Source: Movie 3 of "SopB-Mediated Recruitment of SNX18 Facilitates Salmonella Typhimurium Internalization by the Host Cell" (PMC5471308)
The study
The authors ask whether SNX18, a host sorting nexin with SH3, PX (phosphoinositide-binding) and BAR domains, has a role when Salmonella Typhimurium invades cultured cells. They film tagged normal and mutant SNX18 in live cells given bacteria.

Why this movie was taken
It shows the full-length, unmutated SNX18, for comparison with companion movies of two mutants (SH3 domain deleted; phosphoinositide-binding site mutated). Human HEK293 cells were transfected 16 h earlier with EGFP-SNX18 (green). The bacteria are wild-type strain SL1344 expressing mRFP (red). Single panel, live confocal imaging with a 63x objective, showing a close-up of part of a cell; the black area has no green signal. The caption gives 0.1 min (6 s) between frames, 1-5 min post infection; the printed clock runs from 0.0 to 0.9 min, and some frames may be repeats. No scale bar is visible in the frames supplied.

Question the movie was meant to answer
Where is full-length SNX18 in the cell while a bacterium is present, and does its distribution change over time?

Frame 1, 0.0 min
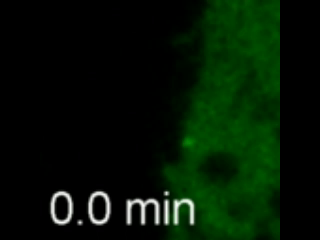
The host cell is being filmed at the edge where Salmonella would enter. From other work, Salmonella injects effectors through its SPI-1 secretion system. SopE and SopE2 activate Rac and Cdc42, SopB remodels phosphoinositides, and the resulting actin ruffles engulf the bacterium. SNX18 could link these steps: its PX-BAR unit binds phosphoinositide-rich, curved membrane, while its SH3 domain binds partners such as dynamin and N-WASP, which drive membrane scission and actin branching. The movie tests whether the intact protein gathers at membrane near a bacterium, as a reference for the mutants lacking one of those contacts.

At this moment most EGFP-SNX18 is spread through the cytoplasm, probably a soluble pool enlarged by overexpression, and it is absent from rounded regions that are probably vacuoles or other organelles. One small focus at the cell margin is brighter than its surroundings, so some SNX18 is already concentrated there, perhaps on a forming endocytic structure, a small ruffle or an early bacterial contact. The cell also extends a short protrusion nearby. No mRFP bacterium is discernible, so the focus cannot yet be tied to invasion; ordinary endocytosis or an overexpression cluster remains possible. Whether it grows, moves or disperses should help separate these.

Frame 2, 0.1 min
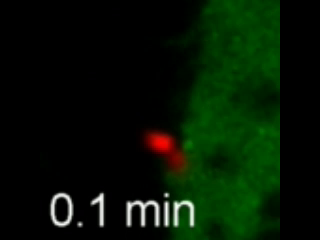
A Salmonella has reached the host cell, touching or nearly touching the margin between the SNX18 focus and the short protrusion. Its mRFP signal was absent 6 s earlier, so it probably swam in or dropped into the focal plane; flagellated Salmonella covers many micrometres in that time. One brighter part lies outside the cell, while a dimmer part meets the cytoplasmic edge. This could be one tilted rod, a dividing pair, or a bacterium that moved during the scan. Overlap at the edge does not show entry.

SNX18 has not gathered around the bacterium. The marginal focus persists beside it but is dimmer, and the rest of the protein remains diffuse. Because the focus preceded visible contact, this bacterium need not have caused it, although one just out of plane could have. The dimming may reflect SNX18 leaving membrane as an endocytic structure matures, or slight focal drift. Effector-driven ruffling usually takes longer than seconds, and no ruffle is visible here.

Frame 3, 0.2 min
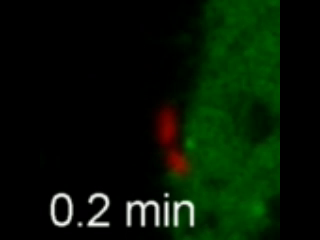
The Salmonella is now probably held to the host cell at one end. Its inner segment has stayed at the same place on the margin for 6 s, while the outer segment has swung from pointing away to lying nearly along the cell edge. Flagellar thrust or Brownian motion could drive such a pivot, with fimbriae or the SPI-1 secretion apparatus providing the grip, though neither is visible here. The bend between two separate segments favours a dividing pair or two touching bacteria over the single tilted rod considered earlier. The shift in mRFP brightness toward the inner segment fits tilting through the focal plane and does not show entry.

SNX18 still forms no cup or ring around the bacterium. The marginal focus remains in place beside the inner segment and is slightly sharper, so its earlier dimming was probably focal flicker rather than SNX18 release. A stationary focus could be a membrane-bound assembly, but a causal link to the bacterium remains unproven.

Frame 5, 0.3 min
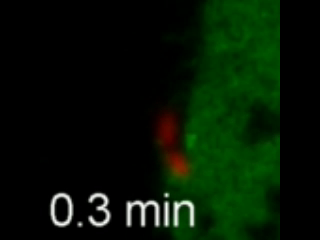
The Salmonella now stays docked, and the host cell may be starting to extend membrane around it. The inner segment has held its place and angle for another 6 s, and the outer segment has stopped swinging, which strengthens the case for firm attachment. The outer segment's mRFP is dimmer, probably because that end has tilted further out of focus.

Faint EGFP-SNX18 now reaches along the side of the inner segment facing away from the cell, ending in a weak spot near the junction of the two segments. Along the inner segment it has risen in 6 s from about a third to about two thirds of the cytoplasmic level. This could be a thin ruffle or lip filled with cytoplasmic SNX18, or SNX18 bound to curved membrane there. Because it stays dimmer than the cytoplasm, it gives no evidence of recruitment, and membrane already lying above or below the plane could also explain it; only persistence or growth would establish a cup.

The marginal focus remains beside the bacterium, still about 1.7 times brighter than the cytoplasm and slightly longer along the margin. A patch deeper in the cytoplasm that was as bright as this focus at 0.2 min has faded, so some SNX18 clusters are transient or move out of focus.

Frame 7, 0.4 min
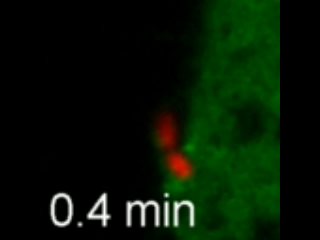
The host cell may be building a shallow pocket around the docked Salmonella, with SNX18 now on both flanks of the inner segment. The marginal focus has become more compact and lies closer to that segment's cell-facing side, near the junction, while a broader EGFP-SNX18 patch has brightened at the opposite flank, by its base. Two small lips filled with cytoplasm would look like this, as would SNX18 binding curved, phosphoinositide-rich membrane at the contact; without a membrane or cytosolic marker, the two cannot be separated.

The faint SNX18 along the outward side has grown as well as persisted. Beside the outer segment it has risen in 6 s from about a fifth to over half of the cytoplasmic level, so the host is probably extending a thin membrane lip along the bacterium. It is still dimmer than the cytoplasm and has not become an SNX18-rich cup. The mRFP of both segments is brighter, and the inner end sits slightly deeper against the cytoplasm. The bacterium probably settled into the focal plane, perhaps pressing into the cell; engulfment is not shown. The large SNX18-free compartment has also shifted toward the margin, so cell movement or focus changes could contribute.

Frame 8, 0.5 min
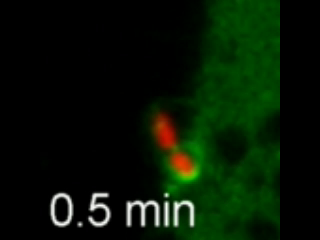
The host cell has now concentrated SNX18 against the docked Salmonella. Within 6 s, a bright EGFP-SNX18 crescent has formed around the inner segment's cell-facing pole, where the previous frame showed no enrichment. It is brighter than the bulk cytoplasm, so a lip merely filled with soluble protein, still possible at 0.4 min, no longer explains the signal here. SNX18 was probably recruited from the cytosolic pool, which can diffuse this far in seconds, onto membrane bent around the pole. Effector-altered phosphoinositides, curvature and SH3 partners could all contribute; stacked membrane folds could add signal.

The marginal focus has broadened into a band flanking the same segment, perhaps merging into this cup. Fainter SNX18 edges the outer segment, and a thin arc links its far end to the cell, probably an extending membrane sheet. The outer segment's mRFP has brightened, so it has likely tilted back into focus. The cup is uneven, so closure is not shown.

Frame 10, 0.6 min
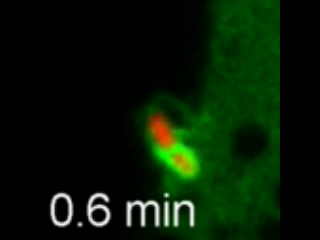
The host cell has extended its SNX18-rich cup into a near-complete sleeve around the inner Salmonella segment. In 6 s the crescent at the cell-facing pole has spread along both flanks to the junction, where EGFP-SNX18 is now brightest, and on to the base of the outer segment. Such rapid spread from the pole outward suggests that SNX18 loads onto membrane as it wraps the bacterium, probably through phosphoinositide and curvature binding, with SH3 partners perhaps reinforcing it. SNX18 signal also overlaps the inner segment's mRFP, as expected if coated membrane lies above and below it. A closed vacuole is not shown, because one optical section cannot reveal whether the membrane has sealed.

The outer segment carries much less SNX18, so coating is local and uneven along the bacterium. The faint arc from its far end is clearer and loops back to the cell around an SNX18-free space, supporting a ruffle that may be trapping fluid beside the bacterium.

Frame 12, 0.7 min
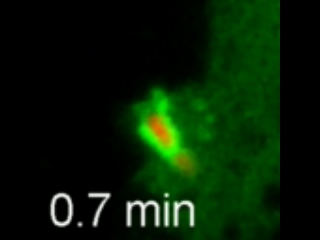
The host cell has shifted its strongest SNX18 coat outward along the Salmonella, so recruitment behaves like a passing wave. Within 6 s the inner segment has lost its bright sleeve, its flanks falling from more than 3 times the cytoplasmic level to about 2 times near the junction and 1.5 times at the cell-facing pole. SNX18 now lines both flanks of the outer segment at about 3.5 times the cytoplasm, where most of that segment had only a thin edge before. The bacterium has barely moved, so host membrane is probably advancing over it. SNX18 may bind as membrane curves around each part, then leave as phosphoinositides change or SH3 partners release. The inner segment's mRFP has dropped by about 40% and the large SNX18-free compartment has faded, so a focus shift may exaggerate the loss, but it would not readily explain the new outer coat.

SNX18-rich projections extend beyond the outer pole, consistent with ruffles. Signal at or slightly above cytoplasmic level, with faint puncta, now fills the earlier SNX18-free gap, suggesting that the ruffle thickened or folded over, rather than retaining a large fluid pocket in this plane. Sealing remains unproven.

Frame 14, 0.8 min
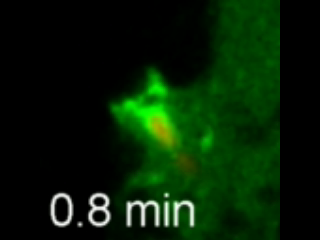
The host cell keeps shifting SNX18 outward, toward the far pole of the docked Salmonella and into the ruffles beyond it. In 6 s the inner segment has fallen to near cytoplasmic level and the outer segment's flanks near the junction have lost more than half their excess SNX18, while the middle of that segment stays coated at nearly 3 times the cytoplasm. EGFP-SNX18 has piled up over the outer pole and along two lengthening projections. Loss behind and gain ahead, in the same direction as before, strengthens the case for brief binding where membrane is actively bending. Effector-driven actin probably pushes these ruffles out, though actin is unlabelled.

Between the projections, SNX18-rich membrane borders a small dimmer gap. It could be fluid being enclosed as in macropinocytosis, but its signal is still above the cytoplasmic level, so it may simply be a less coated part of a folded ruffle. Signal slightly above cytoplasmic level now flanks both sides of the bacterium, so the host has largely surrounded it in this plane, but sealing is not shown. Both segments' mRFP has dimmed, so some coat loss may reflect defocus.

In the nearby cytoplasm, where fainter puncta lay 6 s earlier, one SNX18 patch is now brighter, and a new patch has appeared at the lower margin. Both suggest remodelling away from direct bacterial contact, possibly on endocytic membrane or folds.

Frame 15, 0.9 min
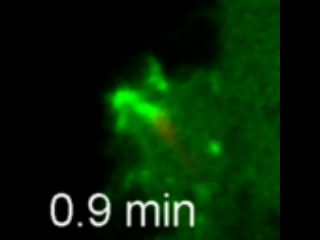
The host cell has now moved the SNX18 coat almost entirely off the Salmonella and into the ruffle beyond it. The outer segment's flanks have fallen from nearly 3 to about 1.3-1.7 times the cytoplasmic level, leaving enrichment at its outer pole. From there, a thick EGFP-SNX18 band runs along one projection, whose tip hooks back toward the cell. Each segment was therefore brightly coated in only two successive time points, which puts the coat's life there between about 6 and 18 s and fits transient binding to newly bending membrane. Both mRFP signals have dimmed again, so the bacterium is probably leaving the focal plane, and some coat loss may be optical; the bright band shows SNX18 itself remains abundant nearby.

The other projection has lengthened but dimmed, and the SNX18-rich bridge closing the small gap has faded to little above cytoplasmic level, weakening the case for a sealed fluid pocket. The host is still ruffling: the margin on both sides of the bacterium has advanced, and a very faint arc, probably a thin membrane sheet, now reaches out from the cell over a larger SNX18-free space beside that projection. The nearby cytoplasmic patch is rounder, slightly brighter and deeper, possibly an endocytic vesicle moving inward. Full-length SNX18 is thus recruited locally and dynamically during contact, but completed bacterial uptake is not shown.

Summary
The host cell holds a large cytoplasmic pool of EGFP-SNX18 and moves some of it briefly to membrane wrapping a Salmonella. At 0.0 min SNX18 was mostly diffuse, with one small marginal focus. A two-segment bacterium, probably a dividing or touching pair, appeared at 0.1 min and by 0.2-0.3 min was probably anchored by its inner segment. SNX18 at no more than cytoplasmic level spread along the bacterium's outward side at 0.3-0.4 min, probably in a thin lip. SNX18 then formed a crescent around the inner pole at 0.5 min, nearly 3 times brighter than the cytoplasm, and sleeved that segment at 0.6 min at almost 4 times. The strongest coat lay on the outer segment at 0.7 min, partly persisted there at 0.8 min, and lay in projections beyond it by 0.9 min, while cytoplasm-level signal came to surround the bacterium.

From other work, SPI-1 effectors drive actin ruffling, and SopB raises PI(3,4)P2 in Salmonella ruffles (PMC3136525). SNX18's PX-BAR unit is reported to bind PI(4,5)P2, and SNX18 is found in complex with N-WASP and dynamin (PMC2966440); its SH3 domain binds dynamin-2 (PMC5891424). It probably reads lipid and curvature here. None of these partners is labelled, and uptake was not shown to finish.

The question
Full-length SNX18 is mainly cytoplasmic before contact, then gathers strongly on membrane around the docked bacterium and in adjoining ruffles. Its distribution clearly changes: diffuse apart from small foci at 0.0-0.2 min, a crescent at 0.5 min, a sleeve around the inner segment at 0.6 min, around the outer segment at 0.7 min, and a band beyond the bacterium at 0.9 min.

The movie answers both parts clearly for this one event. Alone it answers only partly whether the coat leaves the bacterium, because fading mRFP suggests defocus. A companion movie of full-length SNX18 supports real loss: there the signal around the bacterium falls to cytoplasmic level within about 12 s, while the bacterium, though dimmer, stays visible for much longer. This movie alone cannot show which domain is needed. In the companion movies the SH3-deleted protein still rings a bacterium at about twice the cytoplasmic level, whereas the phosphoinositide-site mutant is no brighter beside a bacterium than along the rest of the cell margin. Recruitment therefore seems to depend on lipid binding more than on SH3, though each movie follows only one event. None of them shows whether SNX18 aids invasion.

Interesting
1. The SNX18 coat travels from the inner pole outward, enriching each segment for between about 6 and 18 s. SNX18 may bind only while membrane is bending or a phosphoinositide lasts. I am fairly sure of the order, less sure of the release. A companion movie shows SNX18 rising at entry sites with the Akt-PH and TAPP1-PH sensors but not with Btk-PH, which fits PI(3,4)P2 more than PI(3,4,5)P3. Fast z-stacks with a membrane dye, a PI(4,5)P2 sensor and TAPP1-PH together would test whether loss of a lipid ends binding.

2. SNX18 remains intense in outward projections after it has left most of the bacterium, although BAR domains often prefer membrane that bulges into the cytoplasm. It may coat folds at the ruffle base, bind actin regulators through SH3, or appear bright where membranes overlap. The enrichment is clear and its cause uncertain; the display is near its ceiling from 0.6 min, so peaks on the bacterium and in the ruffle cannot be ranked. Unsaturated super-resolution or correlative electron microscopy, with labelled actin and N-WASP, could separate these explanations.

3. A rounded SNX18 punctum lies in the cytoplasm near the bacterium at 0.9 min, and may be the same structure as a patch slightly nearer the ruffle at 0.8 min and a fainter one at 0.7 min. It could be an endocytic vesicle or small macropinosome, or an overexpression cluster; in other work SNX18 marks early macropinosomes and its overexpression increases their number (PMC2966440). My confidence is low. Fluid-phase dextran, longer tracking and endogenously tagged SNX18, compared with a SPI-1 mutant, would help.

